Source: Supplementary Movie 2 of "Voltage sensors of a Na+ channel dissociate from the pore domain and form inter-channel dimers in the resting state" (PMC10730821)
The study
The authors put purified NavAb, a voltage-gated sodium channel from the bacterium Arcobacter butzleri, into an artificial lipid (DMPC) bilayer and film single molecules by high-speed atomic force microscopy (HS-AFM). The channel is a homotetramer; each subunit has a pore domain and a voltage sensor domain. Constructs with different voltage dependence are compared, with no membrane potential applied.

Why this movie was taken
It shows the KAV mutant, chosen because it should be fully in the resting state at 0 mV. In the study's preparation, channels are held on Ni2+-coated mica by a C-terminal His-tag, so the tip scans the extracellular surface. There are no fluorescent markers: the single-panel orange image is AFM topography, where brighter conventionally means higher. The printed clock runs from 0.0 to 23.4 s over 181 frames (about 0.13 s apart). Scale bar 10 nm; the field is about 30 by 24 nm. Horizontal streaks run along the image rows.

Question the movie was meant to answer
What does the extracellular surface of the KAV channel look like in the membrane, and how does it behave over time?

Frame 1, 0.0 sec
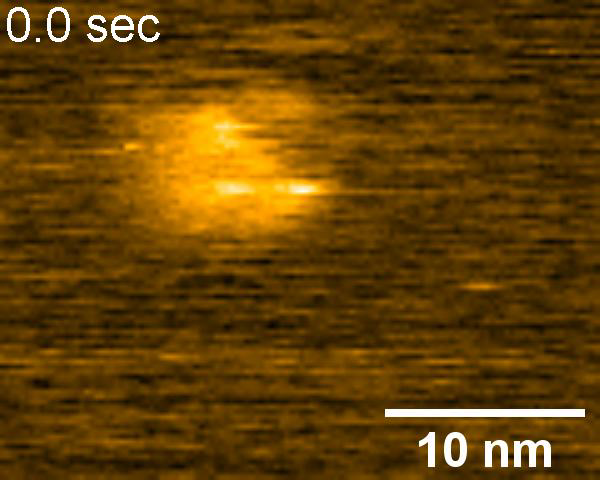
NavAb is a bacterial sodium channel built from four identical subunits. Their pore domains join around a central, ion-selective pore, and each subunit's voltage sensor domain packs at the periphery. In voltage-gated channels generally, depolarization drives the positively charged S4 helix outward, which pulls on the S4-S5 linker and lets the pore open, while hyperpolarization draws S4 back inward to rest. The KAV mutant should need stronger depolarization than 0 mV to activate, so with no potential across this DMPC bilayer its sensors should sit at rest. The experiment asks how that state arranges the channel's extracellular face, and whether the voltage sensors stay against the pore or move.

At the start, one protein assembly stands above a low, nearly featureless lipid surface. It spans roughly 10 by 7 nm, about what a single tetramer would occupy, so it is probably one channel. Its outline is lopsided, with a lower notch on one side, and four subunits cannot be counted. The few highest spots cover only one or a few scan lines, so they could be mobile extracellular loops or brief tip contact noise. The resting state is therefore expected from the mutation; this image alone cannot show S4 position or pore closure.

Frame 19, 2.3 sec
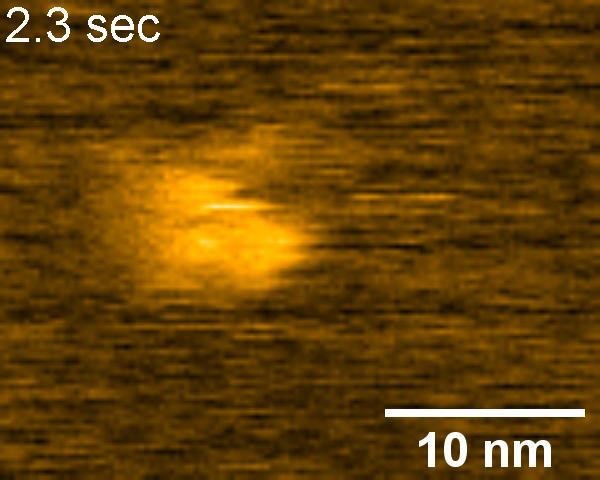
The channel stays assembled through these two seconds, keeping a stable core and a far less constant edge. A broad, high part persists with the notch on the same side, so the protein is probably not rotating freely; its tether to the mica could explain that. The high spot just below the notch recurs near the same place in most scans, which favours a real extracellular protrusion over the chance noise I left open earlier.

The notch is deep by 0.4 s, shallower at 1.6 s and deep again at 2.0 s, while a lower extension beyond it sharpens and fades. A peripheral voltage sensor loosely held against the pore could look like this, but so could a tilted channel or line-to-line scanning noise. I would not call it gating.

Between 2.0 and 2.3 s the whole channel shifts by about 3 nm. With no neighbouring protein as a reference, tethered movement in the lipid cannot be separated from stage drift.

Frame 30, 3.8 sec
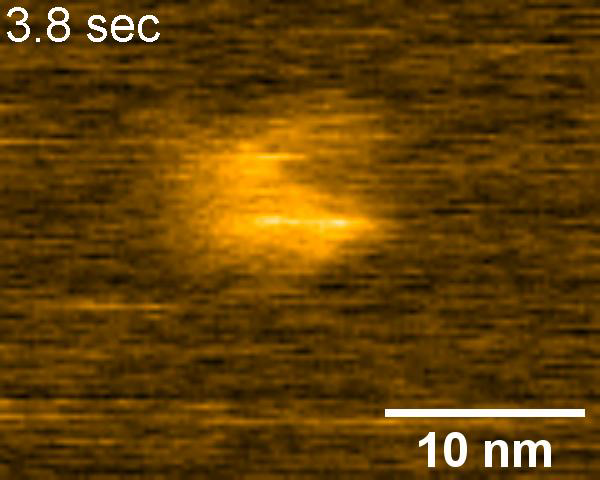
The channel keeps the same architecture and orientation over these 1.5 s, so the asymmetry looks like a lasting property of this molecule or of how it sits on its tether. Its tall part holds one lobe above the notch and a ridge below it. The ridge stays high in nearly every scan and separates into two peaks at 3.1 and 3.8 s, which strengthens the case for real extracellular protrusions. Three peaks around a low notch could be three subunits of a tetramer whose fourth lies lower because of tilt or mobility, but I cannot assign them.

The lower, diffuse arm around the notch is clearest at 3.2 s and faint at 3.1 and 3.5 s. A resting voltage sensor moving loosely beside a steadier pore domain would probably blur this way, though scan noise remains possible.

The whole channel moves about 3.5 nm toward the notch side, mostly after 3.1 s, without obvious rotation. That fits stage drift or tethered translation, not gating.

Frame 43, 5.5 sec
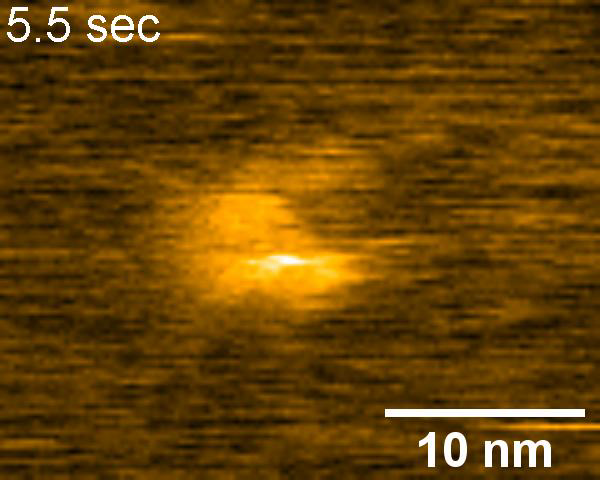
The channel's pore-side architecture is holding steady while its periphery stays hard to resolve. The lobe above the notch and the two peaks of the ridge, clearest at 4.0 and 4.9 s, sit roughly 3 nm apart at three corners of a square. In the study's wild-type movie, four peaks, presumably the pore domains, ring a central dip with neighbours 2.6 to 3.1 nm apart. The matching spacing makes three pore domains of one tetramer the best guess, with the fourth expected at the notch, where no lasting peak appears. It may be lower through tilt or more mobile. The ridge peaks flicker and are nearly merged at 5.5 s, with no lasting rearrangement.

The low arm beyond the notch appears in most scans, so something is probably really there, but no four separate outer domains appear. Resting voltage sensors moving faster than each scan, or sitting away from the pore, would fit, as would tip broadening.

Between 5.2 and 5.5 s the whole channel shifts about 3 nm toward the ridge side without turning, which again fits drift or tethered movement.

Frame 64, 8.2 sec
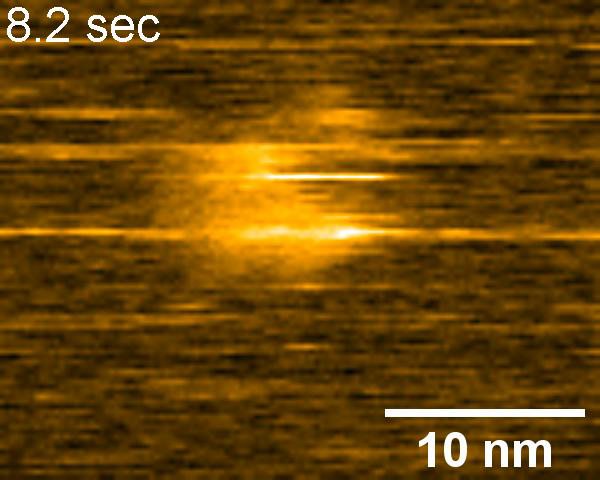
The channel keeps its resting-condition architecture for another 2.7 s, and its pore-side arrangement is now easier to read. At 6.4 s the lobe above the notch and the two ridge peaks stand apart, each about 3 nm from the next, and the ridge splits again at 6.8 s. This strengthens the reading as three pore domains, although the peaks have flattened by 7.3 s without the layout changing. The notch never gains a lasting fourth peak; the bright line across it at 8.2 s is a single scan line among streaks spanning the field, so it is not a subunit rising.

The low arm beyond the notch returns at 6.0, 6.8 and 7.3 s, rising only about half as high as the three peaks, and at 8.2 s its outer patch lies about 4 to 5 nm from the presumed pore centre. It could be a loosely held voltage sensor. It also sits only about 2 nm outside the corner where the fourth pore domain is expected, so it could be that domain, lower and pushed outward. The channel's net shift is about 2 nm.

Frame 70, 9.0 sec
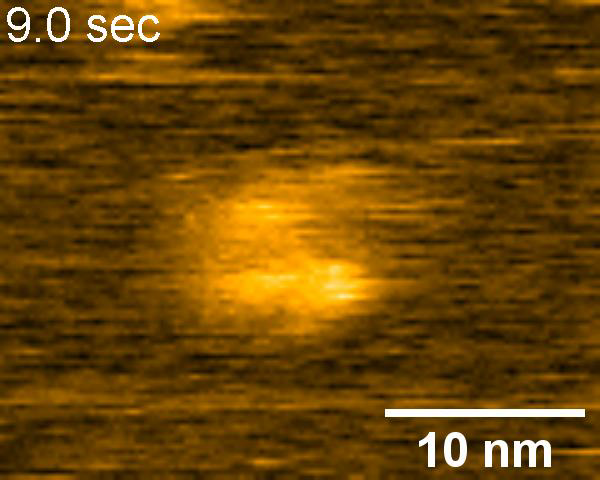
The resting-condition channel again holds a steady pore-side layout, while a low part of its periphery appears to travel with it. At 8.3 s the lobe above the notch and the two ridge peaks stand out together, and the ridge shows two peaks again at 8.5 s, supporting the three-pore-subunit guess. The notch still has no lasting fourth peak; its partial filling at 9.0 s is no larger than earlier scan-to-scan changes.

Between 8.7 and 9.0 s the channel shifts about 3.5 nm toward its ridge side without obvious turning, and the low arm keeps roughly 5 nm from the ridge. The arm therefore probably belongs to this molecule rather than to passing lipid noise. It could be a mobile voltage sensor, but a tip-shape artefact would also move with the protein. A raised patch at the field edge at 9.0 s might be a neighbour brought in by drift, though one scan cannot establish that.

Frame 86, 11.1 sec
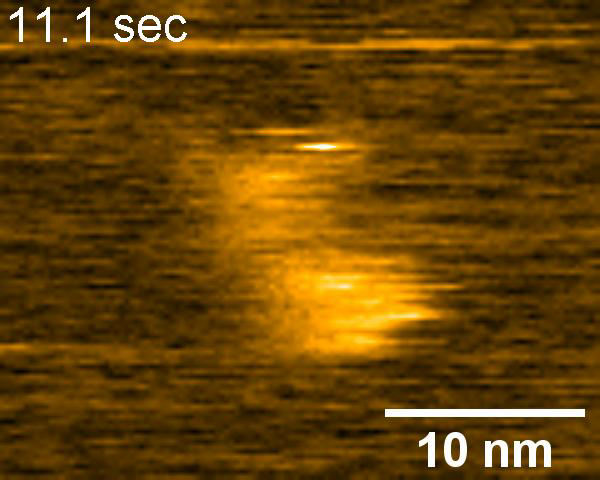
The channel begins to open out here, so its compact assembly is probably deforming. It is still compact at 9.4 s, with the lobe above the notch about 3 nm from the ridge. From 9.8 s the lobe repeatedly stands about 4 nm or more away and the ridge tilts, and by about 11 s the footprint has grown by roughly a fifth with no loss of raised protein. At 10.4 s the same lobe and two ridge peaks are seen, only farther apart, which favours pore domains of one tetramer loosening over new protein arriving.

By 11.1 s the lobe is nearly 7 nm from the ridge's nearest peak, and the ridge is displaced sideways from it. Because each image is built line by line, a tethered channel shifting mid-scan could be sheared this way. However, one such shift would not explain widening that has recurred for over a second. The tip may also be pushing the domains apart.

The low arm is visible at 9.6, 10.0 and 10.8 s, still compatible with a mobile voltage sensor or a displaced fourth pore domain. The raised patch at the field edge returns at 9.2 and 9.5 s, so a neighbour there is more likely than one scan suggested.

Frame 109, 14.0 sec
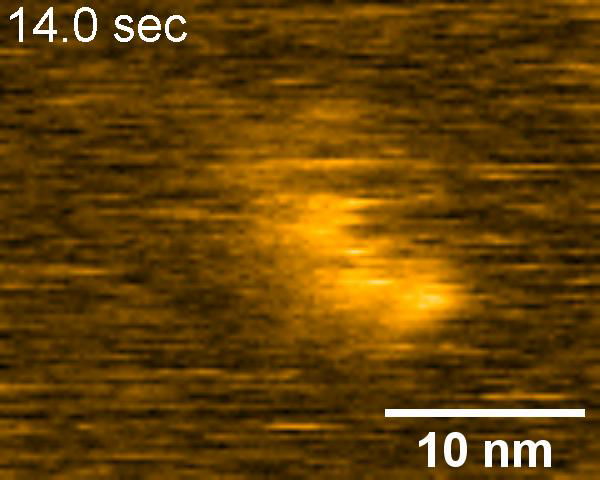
The channel alternates between spread and gathered forms, probably because the pore domains of one tetramer repeatedly part and come back. The ridge, whose two peaks stay about 2.5 nm apart, shifts only about 1 to 2 nm over these three seconds. The lobe lies about 6 to 7 nm from the ridge at 11.6 s, about 5 nm at 12.1 s, roughly 10 nm away across a nearly lipid-level gap at 13.0 and 13.4 s, and again beside the ridge by 14.0 s. At 12.7 s two separate patches about 4 nm apart stand beyond the ridge. Mid-scan shearing, which I kept open at 11.1 s, would have to recur without displacing the ridge, so it is now less convincing.

The ridge pair plus two outer patches would make four, the number of pore domains in the tetramer. The lobe is usually about two-thirds to nine-tenths as high as the ridge, taller than the low arm was, and the total raised protein stays about the same as in the compact form. So my best guess is that two pore domains stay together while others stray. Resting voltage sensors swinging out on the S4-S5 linker remain possible, as do a separate protein or tip dragging. Continuity between scans is inferred.

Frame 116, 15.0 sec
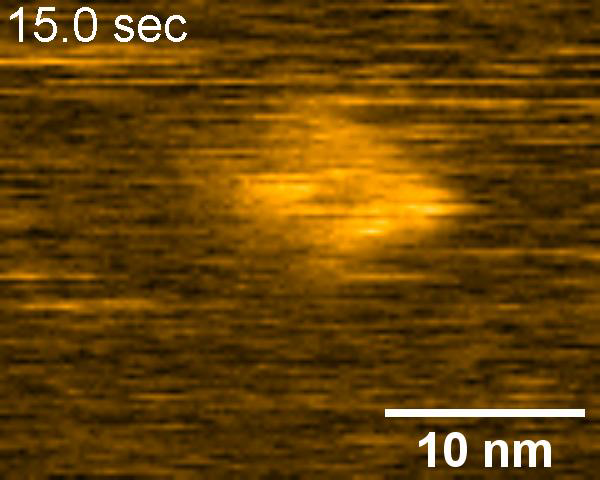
The channel has most likely regained a closed tetrameric arrangement. Within one or two scans of the drawn-out shape at 14.0 s, protein fills the former notch, and at 14.3 s raised material surrounds a shallow central dip, roughly 5 to 6 nm across its long axis. At 14.6 s three high spots of similar height stand around the assembly, and the ring-like outline returns at 14.7 s. Four pore domains around the outer vestibule would fit, although four equal peaks are never resolved.

The lobe and the ridge now share one ring, which supports reading the separated pieces as pore domains of the same channel. Opposite peaks in the study's wild-type movie are only about 4 nm apart, so this ring looks stretched. A groove at 14.8 s is largely closed again by 15.0 s.

Lower patches recur about 4 to 6 nm from the centre on more than one side, rising less than half as high as the ring, consistent with mobile resting voltage sensors outside the pore. The dip does not show whether the pore conducts, since its gate lies on the hidden intracellular side.

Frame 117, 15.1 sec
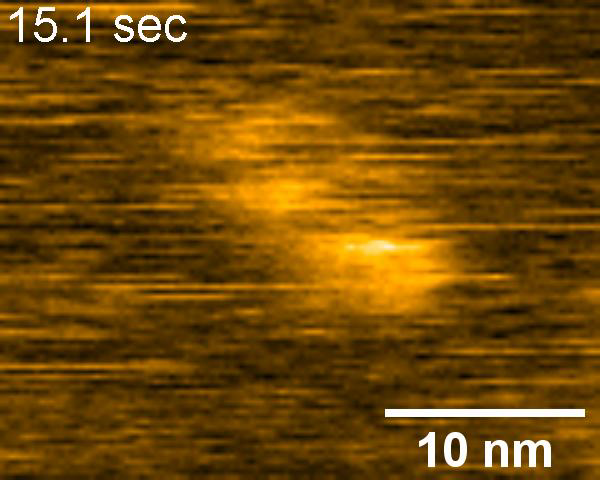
The channel loses its compact outline within a single scan, so the ring-like arrangement of the last second was not a lasting recovery. The high ridge now lies about 2 to 3 nm farther out and carries the tallest spot. The lobe that sat beside it at 15.0 s stays nearly in place, leaving about 6 nm between their centres. A third, lower patch lies about 3 nm beyond the lobe, and the shallow central dip is gone.

This resembles the drawn-out shapes from 11 to 14 s, except that the ridge appears to move this time, not the lobe. If the pieces are pore domains, either side of the ring can give way, and the tetramer opens into a row. Whole-channel movement during line-by-line scanning could produce a similar shape in one scan. The lower patch, about three-fifths as high as the ridge, could be a pore domain or a resting voltage sensor lying outside the row. One scan cannot separate these.

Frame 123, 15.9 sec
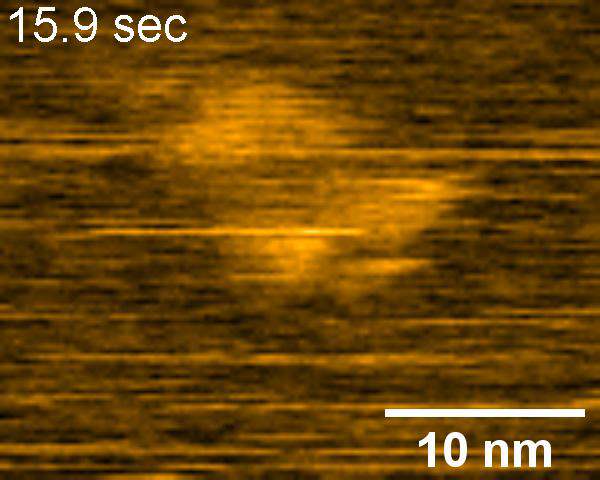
The channel closes up and then spreads again within 0.8 s, so its parts probably move relative to one another. The lobe lies against the ridge from 15.2 to 15.5 s. By 15.6 s raised material is centred about 8 nm from the ridge, across a lower gap, and it stays about 7 to 9 nm away through 15.9 s while the ridge moves only about 2 nm. Whole-channel motion during scanning would have to repeat the same distortion over three scans without carrying the ridge along, so pore domains parting within the tetramer is again the better guess.

The outer patch is about 7 nm wide at 15.9 s and at 15.6 to 15.7 s nearly as high as the ridge. That looks large for one voltage sensor and would suit two pore domains, or a blurred one. At 15.9 s the ridge also flattens into three spots 4 to 6 nm apart. This could be further loosening or a poor scan, and one image cannot decide.

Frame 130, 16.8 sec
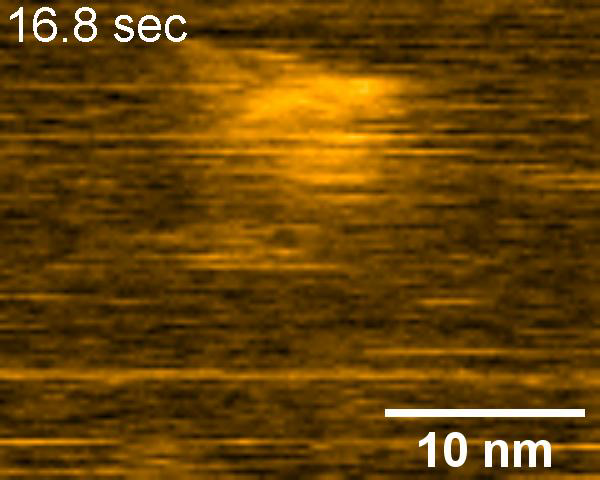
The channel's separated parts come back together, and this time the gathered body forms mostly where the outer patch had been. At 16.0 and 16.1 s the outer patch is still about 8 nm from the ridge. The ridge rises again into a cluster of high points at 16.0 s, so its flattening at 15.9 s was a passing state or a poor scan, not lasting loosening.

By 16.4 s the outer part has become the larger, higher body, with the ridge side reduced to a smaller lobe. At 16.5 and 16.6 s the two join in an assembly about 8 to 9 nm long, and by 16.8 s the ridge's former place lies near lipid level. Neither side is therefore a fixed pore that keeps its place: the tetramer seems to regroup, probably as pore domains pass from one cluster to the other, with drift of the whole channel also possible. The total raised protein stays about the same throughout. A faint patch about 9 nm from the body's highest point at 16.8 s might be a domain still outside, but it appears in a single scan.

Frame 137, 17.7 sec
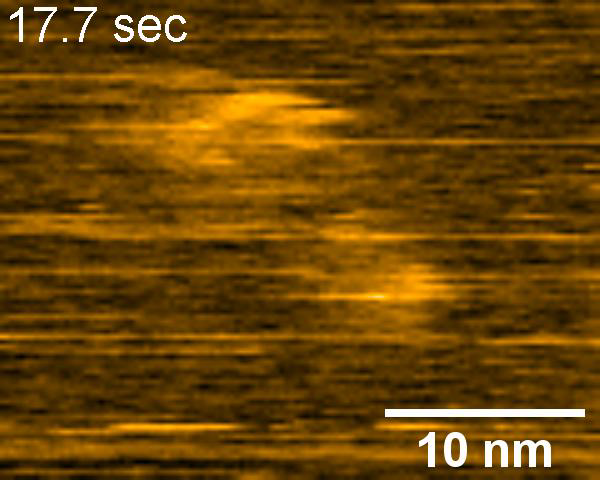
The channel's two parts separate again and stay apart for much of the second, farther than in earlier episodes. At 16.9 s a smaller lobe lies about 8 nm from the main body, and at 17.0 and 17.2 s a lower bridge joins them. The bridge is faint or absent from 17.4 s, and the spacing grows to about 11 nm by 17.7 s, mainly because the lobe shifts sideways while the body moves slightly the other way. The faint patch I discounted at 16.8 s may thus have been this lobe, poorly imaged.

Shearing by motion during a scan should vary, so this persistence makes two real bodies more likely. The body often shows two high spots about 3 to 4 nm apart, while the lobe shows one, so a pair of pore domains parting from a third would fit, and the bridge suggests the pieces are still linked. Voltage sensors straying on an extended S4-S5 linker would be another reading. However, 11 nm far exceeds the spacing within a closed tetramer, so separate proteins or fragments remain possible.

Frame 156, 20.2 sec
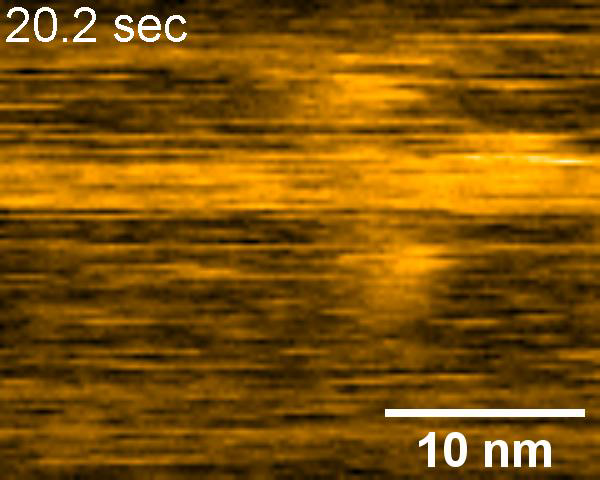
The channel briefly forms a linked chain and then settles into two parts again. From 17.8 to 18.2 s four high spots lie in a bent row between the two ends, two in the larger body, one midway and the smaller lobe, mostly 3 to 6 nm apart. Four spots recurring over four scans would fit the four pore domains of one tetramer opened into a chain, though they could be separate proteins. From 18.3 s the midway spot is lower and comes and goes.

The smaller lobe holds its place within about 1 to 2 nm in nearly every scan. The larger body shows two spots about 4 to 5 nm apart until 19.4 s, then only one, so its apparent sideways drift of about 5 nm is at least partly the loss of its far spot. The spacing falls from about 11 to 9 nm.

Total raised protein drops by about a third after 18.5 s while scan noise is high, so a domain may have sunk, left or become too mobile to image. In the related channel NavMs, the pore joins a four-helix C-terminal bundle through a flexible region (PMC3791462). A link of that kind under the membrane could hold parted pore domains together, but this movie does not show it. A baseline jump obscures the gap at 20.2 s.

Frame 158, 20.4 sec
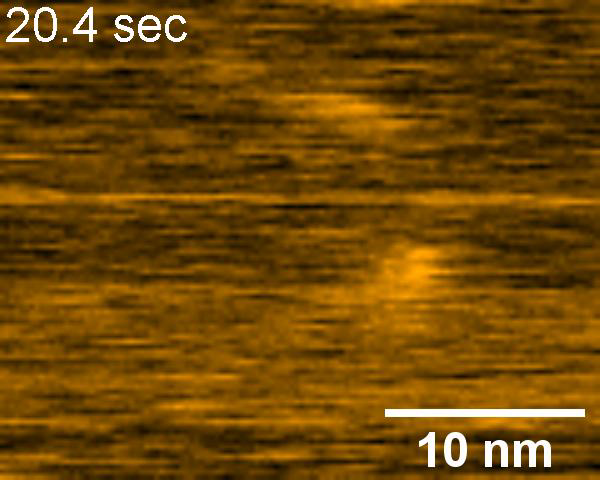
The channel preparation is still split into two parts, so the obscured gap at 20.2 s did not hide a reunion. The field-wide baseline jump has subsided by 20.3 s, and the ground between the parts lies near lipid level, with no clear protein bridge. Their centres stay about 9 nm apart. One part shifts sideways by 2 to 3 nm and then partly back, while the other moves by less than 1 nm, small wandering that would suit a mobile, tethered domain as well as scan noise.

Both parts now look small and low. One is a thin strip about 5 nm long, and the other a patch about 3 nm wide with a faint tail on its far side. Together they hold little more than a third of the raised protein seen in the compact channel, so single pore domains would fit better than halves of a tetramer, with the others perhaps too low or too quick to image. Weaker tracking by the tip could also shrink both parts, so lost protein is not shown, and separate proteins or fragments remain possible.

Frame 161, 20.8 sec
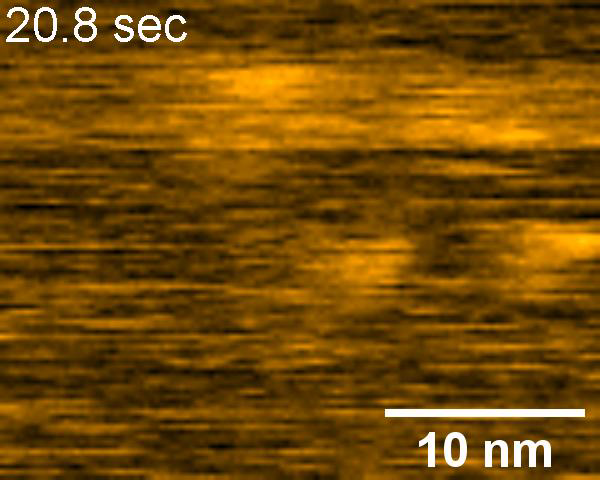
The channel preparation now appears as three separate bodies, perhaps four, which fits several domains of a loosened tetramer standing apart better than a channel with one detached lobe. By 20.5 s the two parts known so far have shifted about 3 to 4 nm the same way, and a third lies about 9 nm from the upper one. It recurs at 20.7 s and is streaked under a baseline jump at 20.8 s, when a fourth patch appears at the field edge, about 10 nm from the lower body.

My two-part description was therefore incomplete: the shared shift may have brought in domains that lay outside the field or were poorly imaged. Four pore domains of one opened tetramer could form such a loose quadrilateral, which would leave no closed pore in the middle, and none is seen. Resting voltage sensors around a pore too low to see, or separate proteins, could look the same. The fourth patch, cut off by the edge and seen once, needs to recur.

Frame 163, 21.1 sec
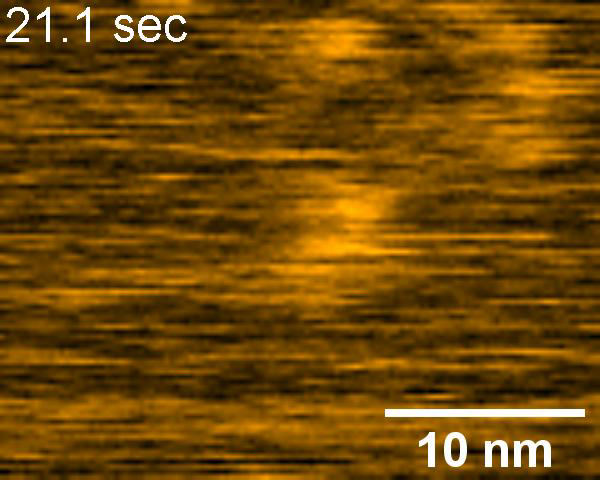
The channel preparation keeps three separate bodies, while the fourth patch I proposed at 20.8 s does not recur at its position in either of the next two scans, so that quadrilateral is not supported. All three bodies are present at 20.9 s, though low and streaked, and clearer again by 21.1 s. Their recurrence makes three real protein domains more likely than noise.

They do not move as one. By 21.1 s the upper body has shifted roughly 4 to 5 nm toward the right-hand one, while the other two move only about 2 nm, leaving neighbours about 9 to 11 nm apart. Pore domains that have come apart but are each tethered could wander independently like this, though so could voltage sensors, separate proteins or fragments.

The right-hand body is drawn out over about 6 nm into two or three patches in both scans, two of them roughly 3 nm apart, the spacing of neighbouring pore domains. It could hold the missing fourth domain, but scan distortion could also split it. No pore is resolved in the space between the bodies.

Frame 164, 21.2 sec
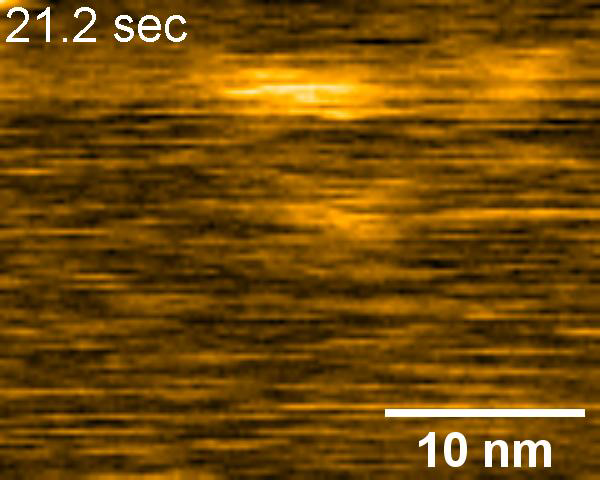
The channel preparation keeps three separate bodies, and they still move independently. The upper body shifts about 3 nm, partly toward the lower one and away from the right-hand one, while the lower body stays within about 1 nm of its place. Their spacing shrinks from about 9 to 7 nm. Stage drift should carry all three together, so loosely tethered domains of an opened tetramer remain my leading guess, with separate proteins or fragments still possible.

The upper body now holds the highest spots and stretches 7 to 8 nm along the scan lines. A raised baseline on those lines exaggerates its height, and sideways movement or tip dragging during scanning could widen it, so a domain rising out of the membrane should not be read from it.

The right-hand body is mainly a single patch again, which weakens my suggestion at 21.1 s that it might include a fourth domain. The lower body looks fainter, and no pore appears between the three.

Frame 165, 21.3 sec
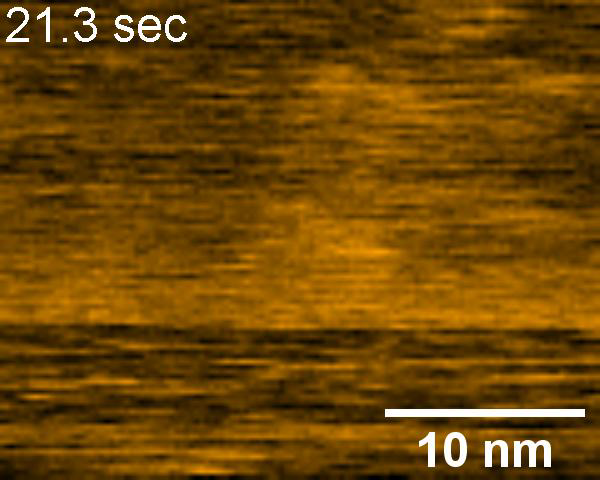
The channel preparation shows no rearrangement that can be trusted in this single scan, because tip contact is poor and the baseline rises before falling abruptly below the lower body. At least two of the three protein bodies probably remain: the lower one is a broad, faint rise within about 1 to 2 nm of its last place, and the upper one is a weak patch shifted about 2 to 3 nm toward the right-hand one. They lie roughly 8 nm apart, close to the previous spacing. The right-hand body is reduced to uncertain streaks.

The upper body's highest spots vanish within one scan, which supports reading them as a baseline or tip effect rather than a domain rising. Loosely tethered domains of an opened tetramer remain my guess, and very mobile domains would also image this faintly. The faintness does not show protein leaving, and the low material between the bodies is too diffuse to be called a pore.

